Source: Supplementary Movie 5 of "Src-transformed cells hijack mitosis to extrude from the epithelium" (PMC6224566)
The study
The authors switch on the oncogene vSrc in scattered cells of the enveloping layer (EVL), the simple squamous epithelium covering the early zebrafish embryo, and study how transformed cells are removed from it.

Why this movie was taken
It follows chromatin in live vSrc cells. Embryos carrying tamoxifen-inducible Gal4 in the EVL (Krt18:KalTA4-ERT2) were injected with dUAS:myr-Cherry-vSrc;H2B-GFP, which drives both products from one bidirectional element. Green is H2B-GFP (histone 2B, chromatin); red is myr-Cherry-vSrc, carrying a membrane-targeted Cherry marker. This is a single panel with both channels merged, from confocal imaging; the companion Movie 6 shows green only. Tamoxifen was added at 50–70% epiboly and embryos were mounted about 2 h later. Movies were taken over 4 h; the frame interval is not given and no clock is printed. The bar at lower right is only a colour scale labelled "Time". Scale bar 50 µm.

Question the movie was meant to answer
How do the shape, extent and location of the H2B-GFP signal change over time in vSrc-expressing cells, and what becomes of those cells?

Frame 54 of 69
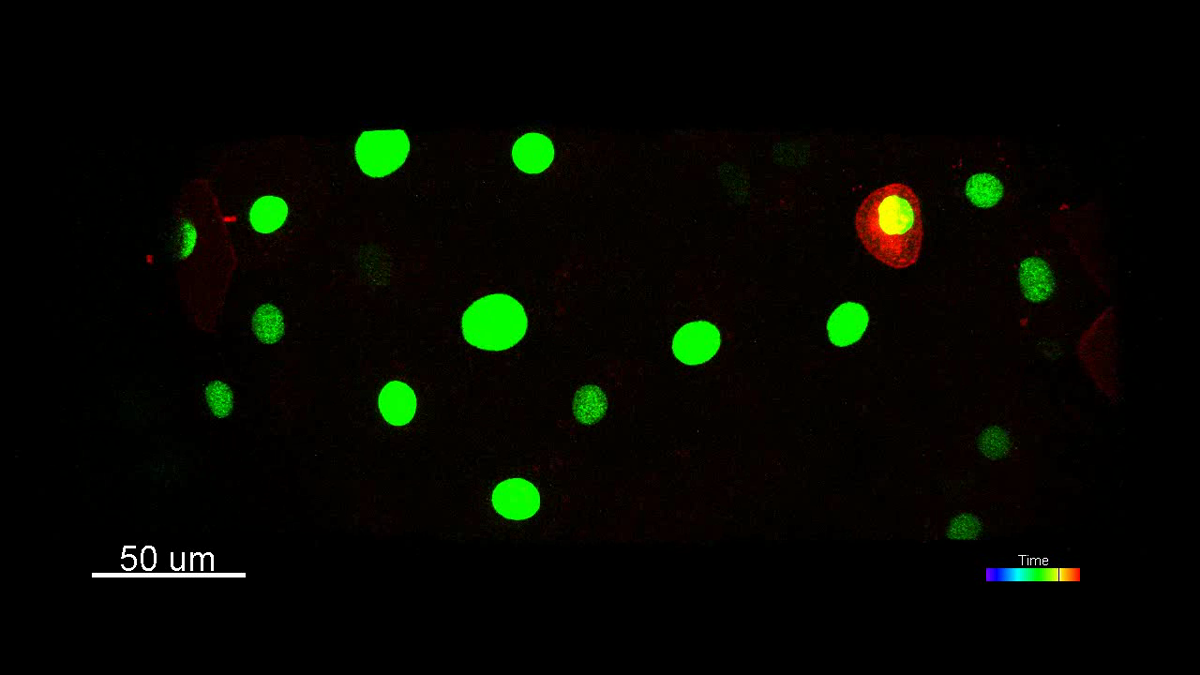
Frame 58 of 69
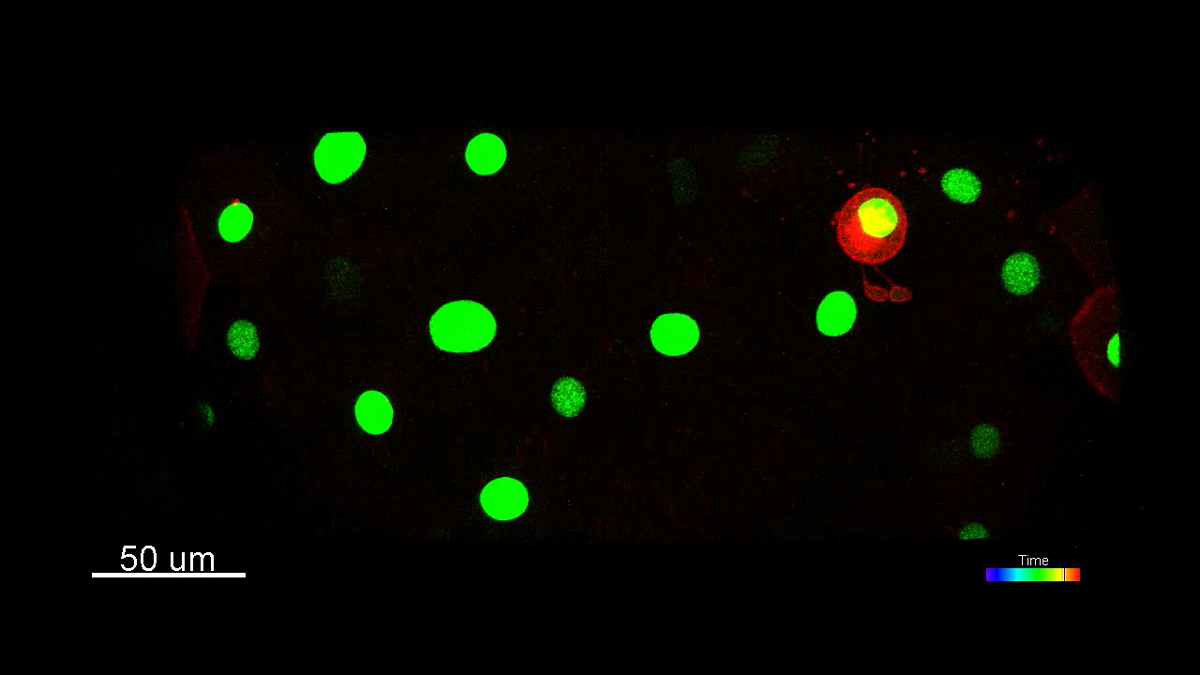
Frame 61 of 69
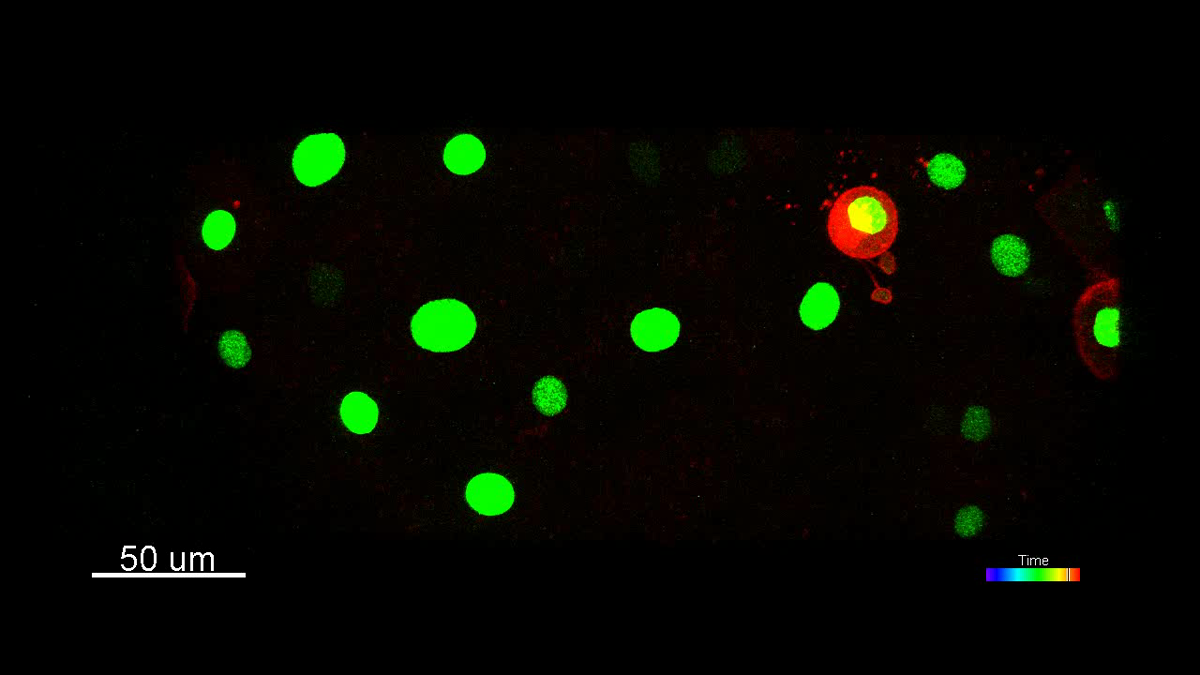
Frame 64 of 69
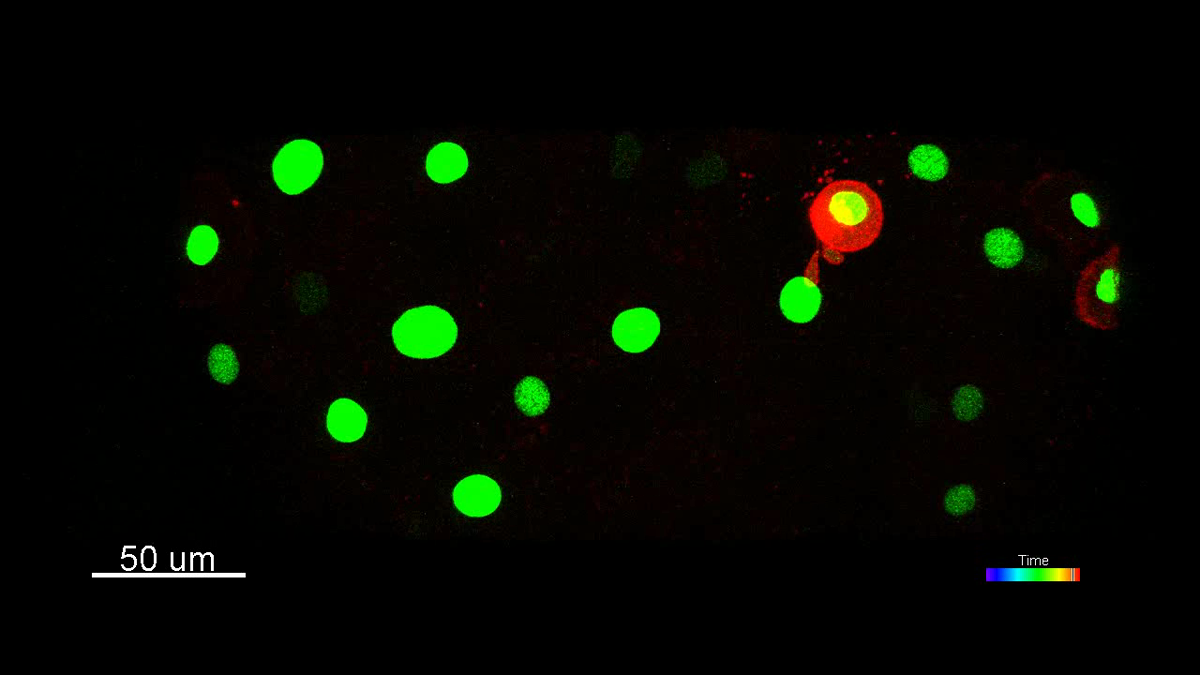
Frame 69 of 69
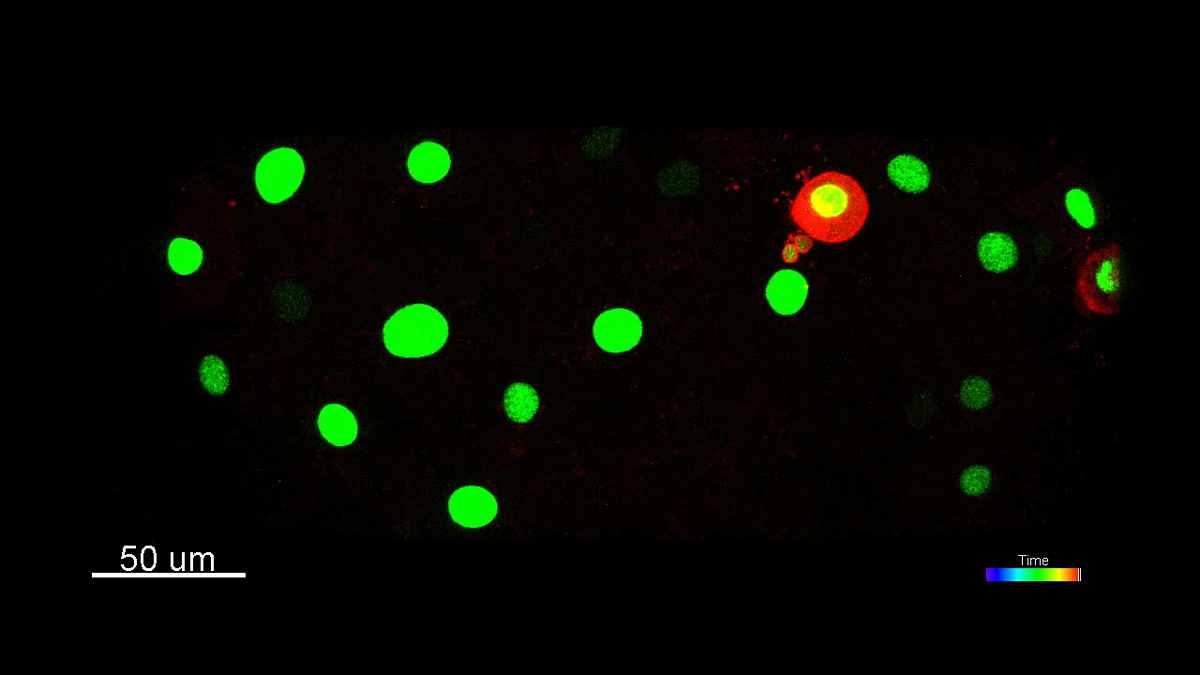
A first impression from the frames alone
The lobes may be two persistent bodies that swing around the cell, not repeated new blebs. Seen: a second lobe joins the first by frame 57, and most later frames show two bodies. In frame 67 one is distinct and a second is probably overlapping the cell edge. They hang below or slightly to one side in 57-61, then lie on the other side of the cell's lower face in 63-69, with the shift falling between 61 and 63. Inference: conserved number, progressive shrinkage and steadily rising H2B-GFP fit two long-lived tethered bodies better than the bleb turnover proposed in the notes. New blebs should reset to the cytoplasmic histone level. The swing could mean the rounded cell has turned within the sheet, so its remaining junctions may be few.

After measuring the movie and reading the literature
Two tethered scraps persist beside an extruding cell
In one oncogene-bearing cell leaving the skin of a fish embryo, two small pieces on thin threads stay beside it for about 45 minutes, shift to its other side without a matching turn of the cell, and gain green histone signal, so they are more likely shed cell pieces than short-lived bubbles.

Three tests this claim needs could not be run: depth of the bodies, one-to-one identity through frames 62 and 67, and an independent H2B-GFP cell. What follows rests on one cell.

A vSrc cell in the fish embryo's surface layer contracts and rounds at about frame 53. One lobe is visible at 55 and two bodies in 14 of 14 frames from 56 to 69, overlapping in 62 and with one projected over the cell in 67. Cherry threads join them to the cell in 57-61 and 64. With about 3.4 min per frame, from Fig. 3e, they last some 45 min. Their mean angle shifts from +21 deg at 61 to -32 at 63, about 16 um. Splices and drift are excluded.

The cell does not make that turn. Interior texture turns about 12 deg in plane across the swing and the nucleus shifts 8 deg the other way; synthetic turns were recovered. Against a wholly still cell, texture steps of 4-10 deg follow in 65-68, and tilt out of plane is untested. The first reader's inference about rotation and few junctions is not supported.

H2B-GFP in body cores rises from 7 and 12 at frame 57 to 137 and 75 at 69, while a patch of mother cytoplasm goes from 17 to 26 and body Cherry rises 1.7 fold. It dips in overlapped frame 62 and then recovers, without a return to the starting level after 63, which argues against bleb turnover. Areas show no progressive shrinkage. A depth effect in the projection may contribute to the rise.

A persisting tethered lobe appears in 2 of 3 independent vSrc movies: one cell in Movie 4 and one in Movie 2, where it lies below the sheet and separates. Each has one main lobe, not a pair. Movie 8 shows none clearly in two cells. In Movie 4 the nucleus swings while the lobe stays, so cell and lobe can move independently; Anillin-GFP in its free body hardly rises.

The source describes apicobasal splitting and 'smaller basal vesicles', and Fig. 3e pictures these two bodies. Persistence, swing and histone rise are not in the passages read. The nearest other paper opened is KRas apical pinching.

Conclusion: probably two persistent pieces of an apicobasal split (about 70%). What moves them, and why histone signal rises, is untested.

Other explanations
1) Recurring blebs: about 10%. For: sampling is about 3.4 min, individual links are ambiguous at 62 and 67, and signal dips at 62. Against: no frame shows a lobe lost and a new dim one elsewhere; threads; 23/34 at 61 to 27/38 at 63. 2) Whole-cell rotation carries the bodies: about 5%. For: small steps of 4-10 deg in 65-68, and out-of-plane tilt is untested. Against: in-plane turn of about 12 deg or less across the 53 deg swing, and the nucleus shift is the other way. In Movie 4 (1 cell) the nucleus goes from 28 to about 117-154 deg over 61-79 while the lobe goes only from 52 to 73 deg, so cell and lobe can move apart. 3) Apoptotic bodies: about 10%. For: compact, increasingly bright bodies, red debris nearby, and the paper says apical parts die after extrusion, presumably by anoikis. Against: nucleus stays whole here; the paper finds vSrc cells negative for cleaved caspase-3 prior to and following extrusion. No death marker in this movie. 4) Passing debris: about 2%; threads and both reporters argue against. 5) The green rise as a depth or thickness effect of the projection: cannot be excluded. 6) Bodies inside an acidic phagosome: disfavoured by rising GFP, not tested.

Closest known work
Nearest: PMC6224566, the source (opened): same split and small basal vesicles, and the two bodies are pictured in Fig. 3e. Left as new: their tracked persistence, the swing without matching cell turn, and the H2B-GFP rise, each in one cell. PMC8664939 (opened): KRasV12 cells of zebrafish epidermis pinch off the apical membrane in basal extrusion; same idea, opposite side, no tethered pair described in the passages read. PMC13522565 (opened): epithelial 'arms' push apoptotic targets in zebrafish embryos, a possible but untested cause of the swing; its cited Hoijman 2021 was not opened. PMC5665469 (abstract opening only): force of extrusion in zebrafish embryonic epithelia.

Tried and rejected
Whole-cell rotation as the cause of the swing: rejected in plane, with synthetic controls. Splice or jump: frame differences smooth. Stage drift: median nuclear shift -4.0 px at 62 and -7.6, 3.1 px at 63, too small. Automatic body segmentation failed where bodies touched the cell or the neighbour nucleus, so core discs on hand-placed seeds were used; these depend on seed placement. First Movie 4 angle measurement failed because the fitted cell included the lobe; repeated with a distance-transform centre. The second vSrc cell at the right edge is cut by the field and cannot be scored. Progressive shrinkage was not found.

